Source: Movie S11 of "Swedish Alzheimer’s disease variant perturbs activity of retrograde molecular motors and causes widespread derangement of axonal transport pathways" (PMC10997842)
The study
The authors use human neurons differentiated from H9-derived neural stem cells to compare axonal transport in cells transduced with normal amyloid precursor protein (APPwt) or APP carrying the Swedish variant (APPswe). They track APP particles, early endosomes and lysosomes by live confocal imaging.

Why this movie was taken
It belongs to the lysosome experiments. Living neurons were stained with LysoTracker DeepRed, which labels lysosomes and other acidic organelles. The caption gives only the number; from the order in the text (APPwt or APPswe, Movies S11 and S12) this is most likely the APPwt neuron, the comparison condition. One panel shows a single neurite; the blue-green-yellow colours appear to be a display scale for signal intensity. Which end faces the cell body is not stated. Recordings in this experiment lasted 30 s; about 60 distinct frames suggests 2 frames per second. No clock is printed. The scale bar is unlabelled, probably 10 µm as in the matching figure.

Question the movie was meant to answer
How do LysoTracker-labelled organelles behave along the axon over the recording: do they move, in which direction, how fast, and do they pause or reverse?

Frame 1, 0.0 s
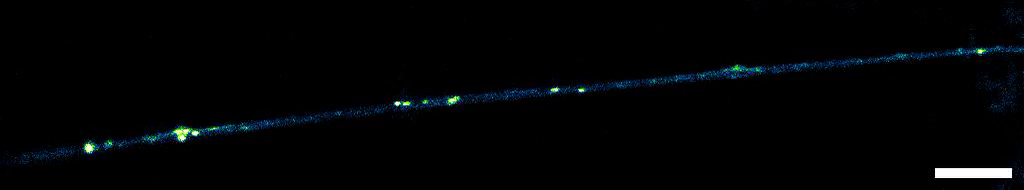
This human neuron distributes its degradative organelles along a long, thin neurite, where lysosomes and late endosomes, kept acidic by a proton pump, trap LysoTracker and stand out as bright spots. In axons generally, microtubules all point their plus ends away from the cell body, so kinesins carry these organelles outward while dynein returns them, often maturing and acidifying, toward the soma. Opposing motors on one organelle, and tethering, can produce pauses and reversals. Because APP and its fragments pass through endosomes and lysosomes, the experiment asks whether the APP variant alters this traffic; this neuron is probably the normal-APP comparison.

At the start, roughly a dozen acidic organelles are spread unevenly along more than 100 µm of neurite, if the bar is 10 µm. One large, intense spot, near one end, is probably a big lysosome or several unresolved ones. Next to it sits a tight cluster, then a looser group and a pair mid-neurite, with long stretches nearly empty. A dimmer, slightly widened site further along may be a small varicosity. The faint signal that fills the shaft is probably weak dye background. One frame cannot tell parked organelles from moving ones, and without the soma's position, direction cannot yet be called anterograde or retrograde.

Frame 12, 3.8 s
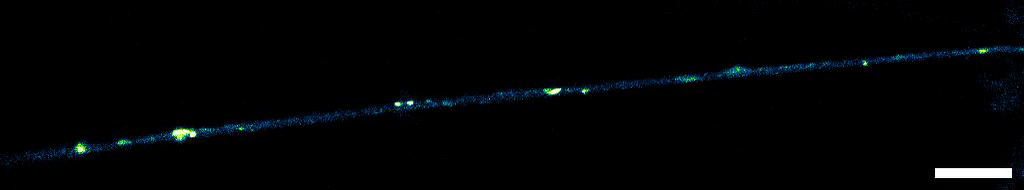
The axon now shows active, two-way traffic among mostly parked organelles. One bright LysoTracker-labelled organelle leaves the mid-neurite group and runs steadily away from the end with the large spot, covering about 13 µm without a visible stop until it overlaps the nearer member of the parked pair. A smaller organelle travels the opposite way from the far end. With the assumed scale and frame rate, both move at roughly 3–4 µm/s, fast for lysosomes and consistent with microtubule motors rather than diffusion. Probably kinesin drives one and dynein the other, but without the soma, neither can be assigned.

The mover and the parked organelle overlap at the end; passing, docking and fusion cannot yet be told apart. The large spot shifts about 1 µm early, then stops, and its small neighbour creeps toward the cluster. The cluster and both mid-neurite pairs barely move, so stalling is probably local to each organelle, through tethering or inactive motors, rather than a failure of the track.

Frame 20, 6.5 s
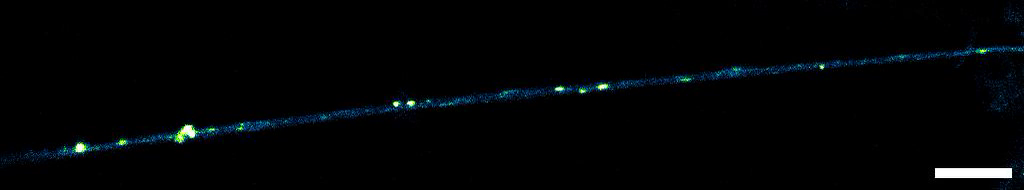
The moving lysosome passes both parked organelles without being captured. After overlapping the first, it emerges, merges optically with the second, then separates on the far side, leaving two spots close to where the pair stood and similarly bright. That favours passing over stable docking or fusion, the question left open earlier. The mover averages roughly 2.4 µm/s here, slower than before: it slows beside the second organelle and speeds up again as it clears it. Crowding or a change of microtubule track could explain the slowing, but its motors clearly remain engaged.

The smaller organelle coming the other way covers about 5 µm in the first second, then halts in otherwise sparse axon and stays put, without reversing. Its pause therefore needs no visible obstacle; motor detachment, balanced opposing motors or tethering are all possible. In the bright cluster, organelles shift around one another into a more compact arrangement but do not travel, while the mid-neurite pair nearer it remains parked.

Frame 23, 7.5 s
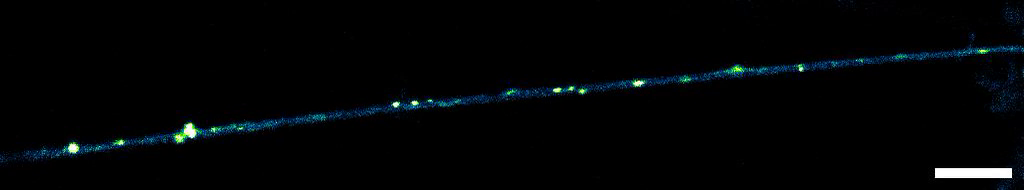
The axon's two travelling lysosomes are both moving now. The brighter one, clear of the parked pair, covers about 4.6 µm in two nearly equal steps. This return to fast, steady transport supports a local cause, such as crowding, for its earlier slowing. The smaller organelle resumes its original direction, toward the large-spot end, covering 2.7 µm and speeding up. Its halt was therefore a reversible pause; motors probably re-engaged or a tether released.

In the pair just passed, the nearer organelle lengthens, then resolves into two dimmer spots, one displaced about 2 µm toward its parked neighbour. Two closely apposed lysosomes may have separated, or one may have divided. Exchange with the passing organelle therefore cannot be excluded, although the mover was clearly not captured.

The large lysosome creeps about 0.9 µm away from the cluster, while the cluster holds its place. The small varicosity-like site brightens, perhaps as an acidic organelle enters focus or concentrates there.

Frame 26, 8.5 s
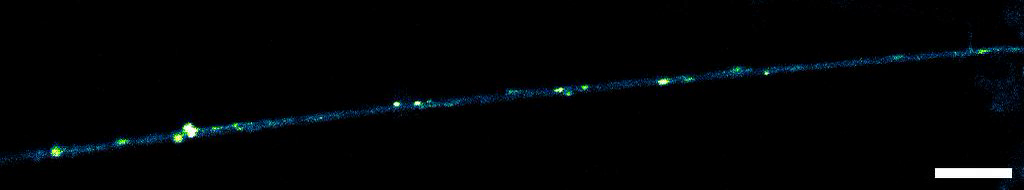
A previously parked stretch of axon becomes active, with two lysosomes apparently passing each other. The spot that split from the nearer organelle of the mid-neurite pair continues away from the large-lysosome end, while the pair's farther member leaves its site in the opposite direction. Each travels almost 2 µm. They overlap midway and emerge with their side-to-side offset preserved, favouring passing along separate tracks over contact and rebound. Parking was therefore reversible for this organelle too.

The large lysosome turns its earlier creep into sustained transport, moving 2.2 µm away from the cluster, so its size does not prevent motor-driven movement. Its signal falls, probably through a focus change, though lower dye content or acidity is possible. The small organelle continues in the same direction at about 4.5 µm/s, while the bright outward mover from earlier advances 3.3 µm and slows nearing a dim, stationary organelle. The cluster stays parked. The varicosity-like site dims again, so its brightening was not lasting accumulation.

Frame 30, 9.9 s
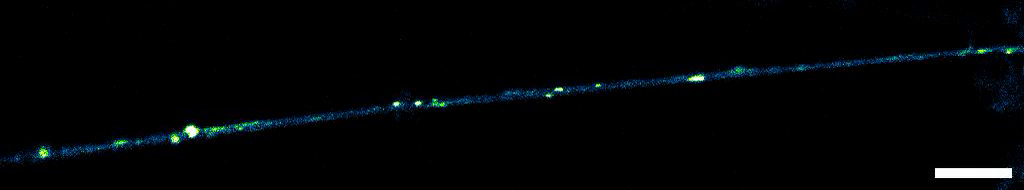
The two travelling lysosomes, approaching from opposite directions, converge and overlap at the end, forming one spot about 2 µm long. The small one runs about 6 µm/s, faster than before, along one edge of the axon and past the varicosity-like site without stopping, so the swelling does not obstruct it. The brighter mover covers about 4 µm, starting slowly and speeding up as it reaches and passes the dim organelle, whose signal may form the elongated spot's weaker end. Overlap cannot distinguish passing from contact or fusion.

In the mid-neurite group, the organelle that recently started toward the large-lysosome end passes another, staying on its own side of the axon, at about 1.8 µm/s. This again suggests parallel tracks. The split-off organelle moves about 2 µm the other way, slowing in the last step.

The large lysosome continues away from the cluster at roughly 1 µm/s, while the cluster mostly stays parked. A further organelle enters at the far end, heading inward like the small mover.

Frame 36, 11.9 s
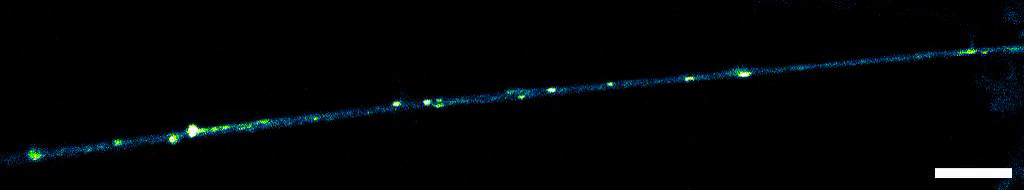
The axon's brighter travelling lysosome clears its encounter and keeps going, which favours passing over stable docking or fusion. It separates from the overlap and advances about 6 µm in its original direction, at roughly 3 µm/s, running along one edge of the varicosity-like site and just beyond its centre without stopping. The small oncoming organelle, by contrast, probably halts: a spot remains near the dim, stationary organelle, shifting less than 1 µm and at one point resolving into two parts. Its fast run therefore seems to end at an occupied site, where crowding, tethering or motor release could hold it, though the encounter may be coincidental.

Near the far end, the incoming organelle reaches one that had been parked since the start, and bright signal then begins to move inward from that site. Probably the two now lie close together, although fusion or exchange cannot be excluded.

In the mid-neurite group, one organelle continues toward the large-lysosome end at about 1.8 µm/s, while its neighbour creeps the same way and slows. The probable split-off organelle inches outward, mostly in its last step. In the pair nearer the cluster, the member that had been creeping outward advances another 1.3 µm; its partner stays. The large lysosome slows after an early step.

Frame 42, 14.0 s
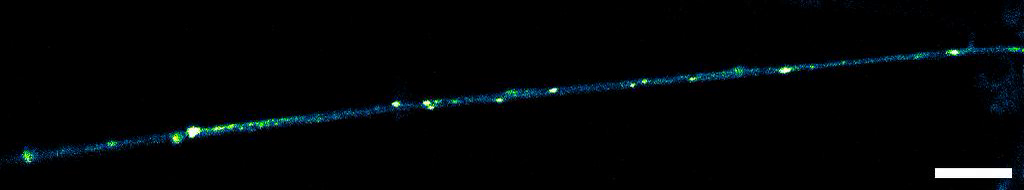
The small travelling lysosome leaves the occupied site where it had halted and resumes its original direction, so that stop was another reversible pause rather than the end of its run. The dim organelle stays behind as a separate spot, arguing against lasting docking or fusion. Over the interval the released organelle covers about 7 µm in uneven steps, averaging 3.5 µm/s, then meets the probable split-off lysosome, now moving steadily outward at about 2.1 µm/s. The two keep to opposite sides of the axon and separate again, so they probably pass on parallel microtubule tracks, with no lasting capture.

The brighter mover travels about 5 µm past the varicosity-like site at a steady 2.5 µm/s, as if its motors meet little resistance; the site keeps its own weak signal. Near the far end, the elongated signal left where the incoming organelle met the parked one compacts and continues inward at roughly 1 µm/s, so that long-parked site has emptied. The mid-neurite mover continues toward the large lysosome at 1.4 µm/s, while the cluster's brightest member and other spots remain parked.

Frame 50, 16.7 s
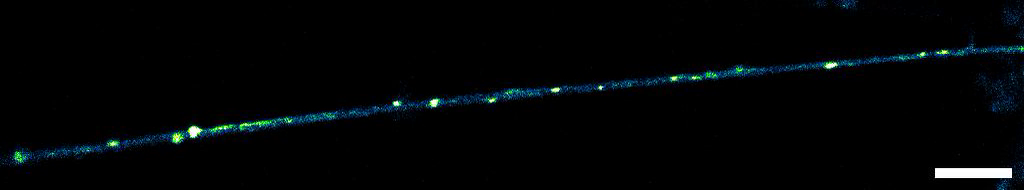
The axon's traffic turns stop-and-go. The inward-moving signal near the far end resolves into two dimmer spots: one runs about 4 µm before stalling, the other stops 3 µm behind. They are probably the incoming organelle and the formerly parked one, which travelled together and now separate, though fission is possible. The small traveller also hesitates after its crossing, then accelerates from near-standstill to about 3.6 µm/s without reversing, as if its motors re-engaged. The probable split-off lysosome continues outward at 1.5 µm/s toward the dim, stationary organelle.

The brighter mover advances 6 µm, slowing progressively from about 2.8 to 1.7 µm/s with no visible obstacle. This breaks its earlier steady pace, but its direction never changes; fewer engaged motors or local drag could explain it.

The mid-neurite inward mover travels about 1.3 µm, then parks. Nearer the cluster, two neighbouring spots converge into one as the trailing one catches up; overlap alone cannot show fusion. The large lysosome creeps away at only 0.4 µm/s while the cluster stays anchored. Each organelle seems governed by its own motors and tethers rather than an axon-wide signal.

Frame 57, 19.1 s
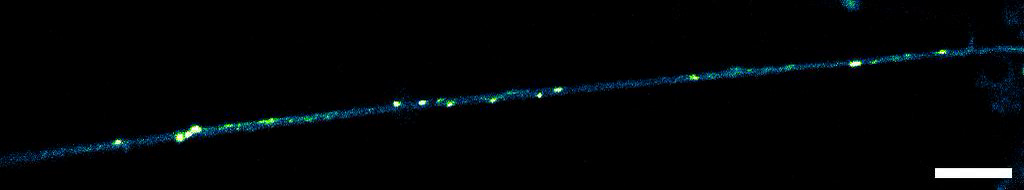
The axon's two mid-neurite lysosomes separate after their overlap, so their convergence did not end in lasting fusion. One component moves about 1.6 µm toward the cluster and another about 2 µm outward, while a dim one stays between them; fission or exchange within the contact remains possible.

The small traveller keeps its inward course at roughly 3.3 µm/s, running past the parked mid-neurite organelle and emerging on the cluster side while that one stays put. This is another crossing without capture. The probable split-off lysosome slows to about 0.8 µm/s, then picks up a little as it overlaps the dim, stationary organelle; whether it docks or passes is not yet clear. The bright mover slows to about 1.3 µm/s without reversing. Near the far end, the front member of the separated pair, stalled since 15.7 s, steps almost 2 µm further inward.

The large lysosome travels at about 1.3 µm/s and leaves the recorded stretch, so its creep was slow transport rather than local jitter. In the cluster, the brightest member lengthens and resolves into parts, one shifting about 1 µm toward its neighbour. Its apparent anchoring therefore hid several organelles, or one being stretched, probably by motors pulling on part of it.

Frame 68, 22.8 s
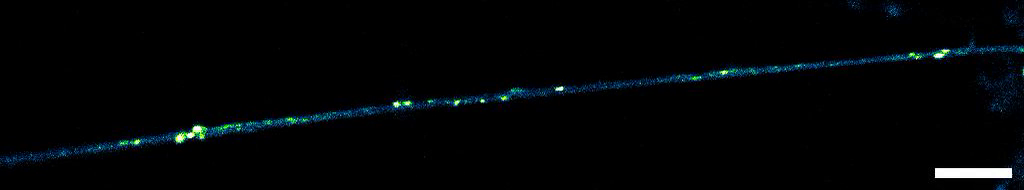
The axon's bright travelling lysosome recovers from its slowdown and accelerates without reversing: after crawling at about 1.5 µm/s it runs outward at roughly 5 µm/s. Its motors probably shook off drag or re-engaged. On the way it passes the small organelle stalled on the opposite side of the axon, which shifts only about 0.7 µm outward. It ends beside the parked organelle near the far end, still resolvable on the opposite side, with a faint spot just behind it.

The small traveller continues inward at about 2 µm/s, slowing as it crosses the parked mid-neurite organelle. That organelle, which had arrived moving inward, shifts about 1.5 µm outward: a slow reversal. Two spots emerge, favouring passage over fusion. The dim, stationary organelle also stays behind while an organelle, probably the split-off lysosome, emerges outward at an unbroken pace of about 1.1 µm/s. That suggests passing rather than docking.

On the side where the large lysosome left, a small organelle runs outward into the cluster at nearly 3 µm/s, and a spot emerges beyond it on the same side of the axon at the time that speed predicts, so it probably slipped through. The large lysosome's former small neighbour also turns round: after drifting inward it now moves outward toward the cluster, gradually accelerating. The cluster itself stays anchored without blocking the axon.

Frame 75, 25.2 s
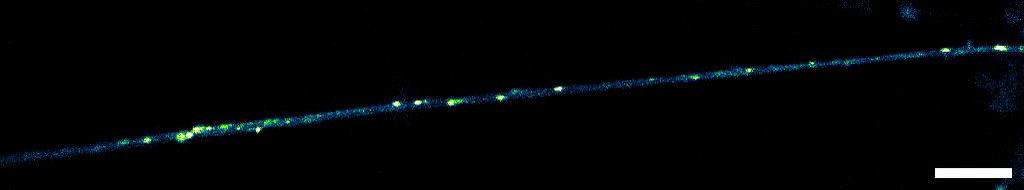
The axon's bright lysosome passes the parked organelle near the far end and runs on outward at about 3 µm/s, while its neighbour stays put: another crossing without capture. The small organelle it had just passed leaves its stall and runs inward, covering about 13 µm and accelerating to about 6 µm/s. It is probably the front member of the pair that came in from the far end, so this resumes its original direction after a long pause. Such speed suggests a small, lightly loaded carrier, probably pulled by several cooperating motors.

The small organelle that slipped through the cluster hesitates at its edge, then accelerates outward to roughly 5 µm/s along one side of the axon. The cluster's brightest member lengthens and sheds a part, which moves about 1.5 µm outward on the other side. The brighter lysosome approaching the cluster stalls about 4 µm short, so its earlier acceleration was not sustained.

The small inward traveller slows and overlaps the parked mid-neurite organelle; docking, fusion and passing remain unresolved. Its cluster-side neighbour, which had been moving inward, turns back about 1.7 µm outward. The probable split-off lysosome continues outward at about 1.4 µm/s.

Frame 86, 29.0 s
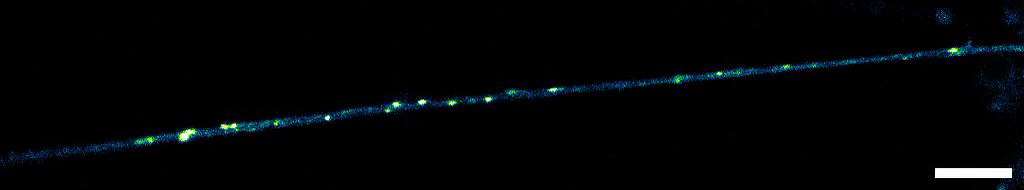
The axon resolves its last open contact as passing: the small traveller emerges from the mid-neurite organelle, runs inward at about 2.3 µm/s past two more parked organelles, and leaves all three behind. Further along, the dim, fast organelle meets the probable split-off lysosome, and both separate again. The split-off one continues outward at a steady 1.3 µm/s, while the fast one drops from about 6 to 1 µm/s at the varicosity-like site. That site may slow some cargo after all, though others crossed it freely.

The bright lysosome leaves the recorded stretch at about 3 µm/s. The organelle it passed, long parked, now shifts about 1 µm outward as dimmer signal appears beside it. The organelle that slipped through the cluster slows to about 1 µm/s, then speeds up to about 3.5. The part shed by the cluster parks about 3 µm from its origin. The lysosome stalled short of the cluster stays put while a dim organelle moves up behind it. The dim, stationary organelle creeps over 2 µm inward, back against its earlier slow outward drift.

My "outward" and "inward" mean only away from or toward the large-spot end; without the soma, neither can be assigned to kinesin or dynein. The fast travellers paused but none clearly reversed, whereas several slow or parked organelles changed direction over 1–5 µm, as balanced opposing motors could produce.

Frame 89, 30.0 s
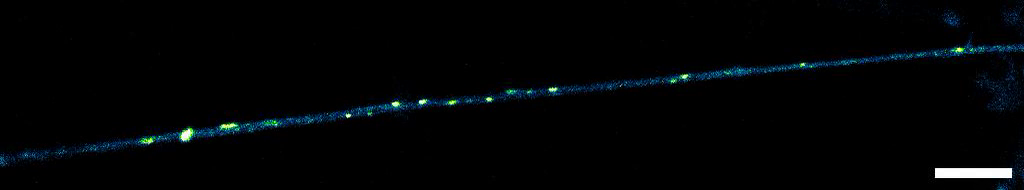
The axon ends the recording as it has run throughout, with travellers moving both ways past parked organelles. The dim, fast organelle's slowing at the varicosity-like site was temporary: it leaves inward, covering about 4.5 µm and accelerating, and is still moving when the movie ends about 1.5 µm from the dim, nearly stationary organelle, which itself creeps about 0.5 µm. Motors probably re-engaged or local drag eased. The probable split-off lysosome quickens outward to about 2 µm/s.

Closer to the cluster, the small inward traveller (about 2.4 µm/s) and the outward organelle that had slipped through the cluster (hesitating, then running about 2 µm) approach each other; the movie ends before they meet. On the cluster's other side, the dim follower catches up with the stalled lysosome and the two overlap, too late to tell contact from fusion.

Near the far end, a faint organelle moves outward and is then no longer distinct. It may have caught up with the long-parked organelle, which edges about 0.7 µm outward beside a short side process, or simply faded. Most mid-neurite organelles stay put, so mobility still differs organelle by organelle.

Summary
This human axon moves acidic organelles in both directions along a shared shaft while many others stay parked. Lysosomes and late endosomes trap LysoTracker, and kinesin and dynein probably drive their long, directed runs. From the start, a bright lysosome ran away from the large-spot end ("outward"). It passed parked organelles by 6.5 s, slowed to about 1 µm/s near 18 s, sped up to about 5 µm/s and left soon after 26 s. A small organelle travelled inward, halting near 6, 11.5 and 15 s, then resuming its course each time. The large lysosome barely moved at first, travelled inward from about 6.5 s and left by 19.1 s. Parked sites also changed: a mid-neurite spot split at 7.5 s, a far-end organelle moved off after an incoming one reached it (11–12 s), a small organelle probably slipped straight through the cluster (21–23 s), and the cluster shed a part outward near 25 s. Opposing travellers repeatedly crossed and separated. Moving and parked organelles coexisted throughout, which suggests that local motor activity and tethering, rather than an axon-wide signal, set each one's mobility.

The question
The movie answers this partly. Acidic organelles do move, in both directions, while others stay parked: the bright lysosome crosses from mid-neurite (0.0–7.5 s) to the far end (22.8 s). On the assumed scale and frame rate, runs were mostly about 1–5 µm/s, peaking near 6; the large lysosome managed about 0.4–2 µm/s. For comparison, LAMP1 organelles in mouse cortical axons average 2.4 µm/s anterograde and 1.5 µm/s retrograde (PMC9718525), so the fastest runs here are fast. Pauses are clear, and fast travellers resumed in the same direction. Reversals were seen only in slow or parked organelles, over 1–5 µm: for example, the large lysosome's small neighbour drifted inward until 14 s, then moved about 5 µm outward from 18 s. Without the soma, neither direction can be called anterograde or retrograde. One neurite cannot show an effect of APPswe.

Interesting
First, fast travellers kept their direction through every pause, whereas slow organelles turned round. Fast ones may be dominated by one motor type, and slow ones may carry more evenly matched kinesin and dynein, which can compete on one lysosome (PMC9452499). I am moderately sure of the pattern, given few tracks and 30 s, and less sure of the cause. Longer recordings with the soma marked, plus acute inhibition of dynein or kinesin, would test it.

Second, opposing organelles crossed without lasting capture, sometimes keeping to opposite sides of the shaft (8.5 and 14.0 s), and a small one apparently traversed the cluster along one edge. Separate microtubule lanes could explain this. Passage is likely, lanes less certain, and brief exchange remains possible. Super-resolution imaging of tubulin with lysosomes, or two-colour lysosomal cargo, could distinguish these.

Third, some spots resolved into separately moving parts (7.5, 16.7 and 19.1 s), and the cluster's brightest member shed one near 25 s. These sites could be reservoirs of tethered lysosomes, or places of fission; the 16.7 s case more likely separated two organelles that had met near 11–12 s. The separations are fairly clear, but their mechanism is not. Faster, higher-resolution imaging of LAMP1-labelled membranes, with an ER-contact marker or tether knockdown, would help.

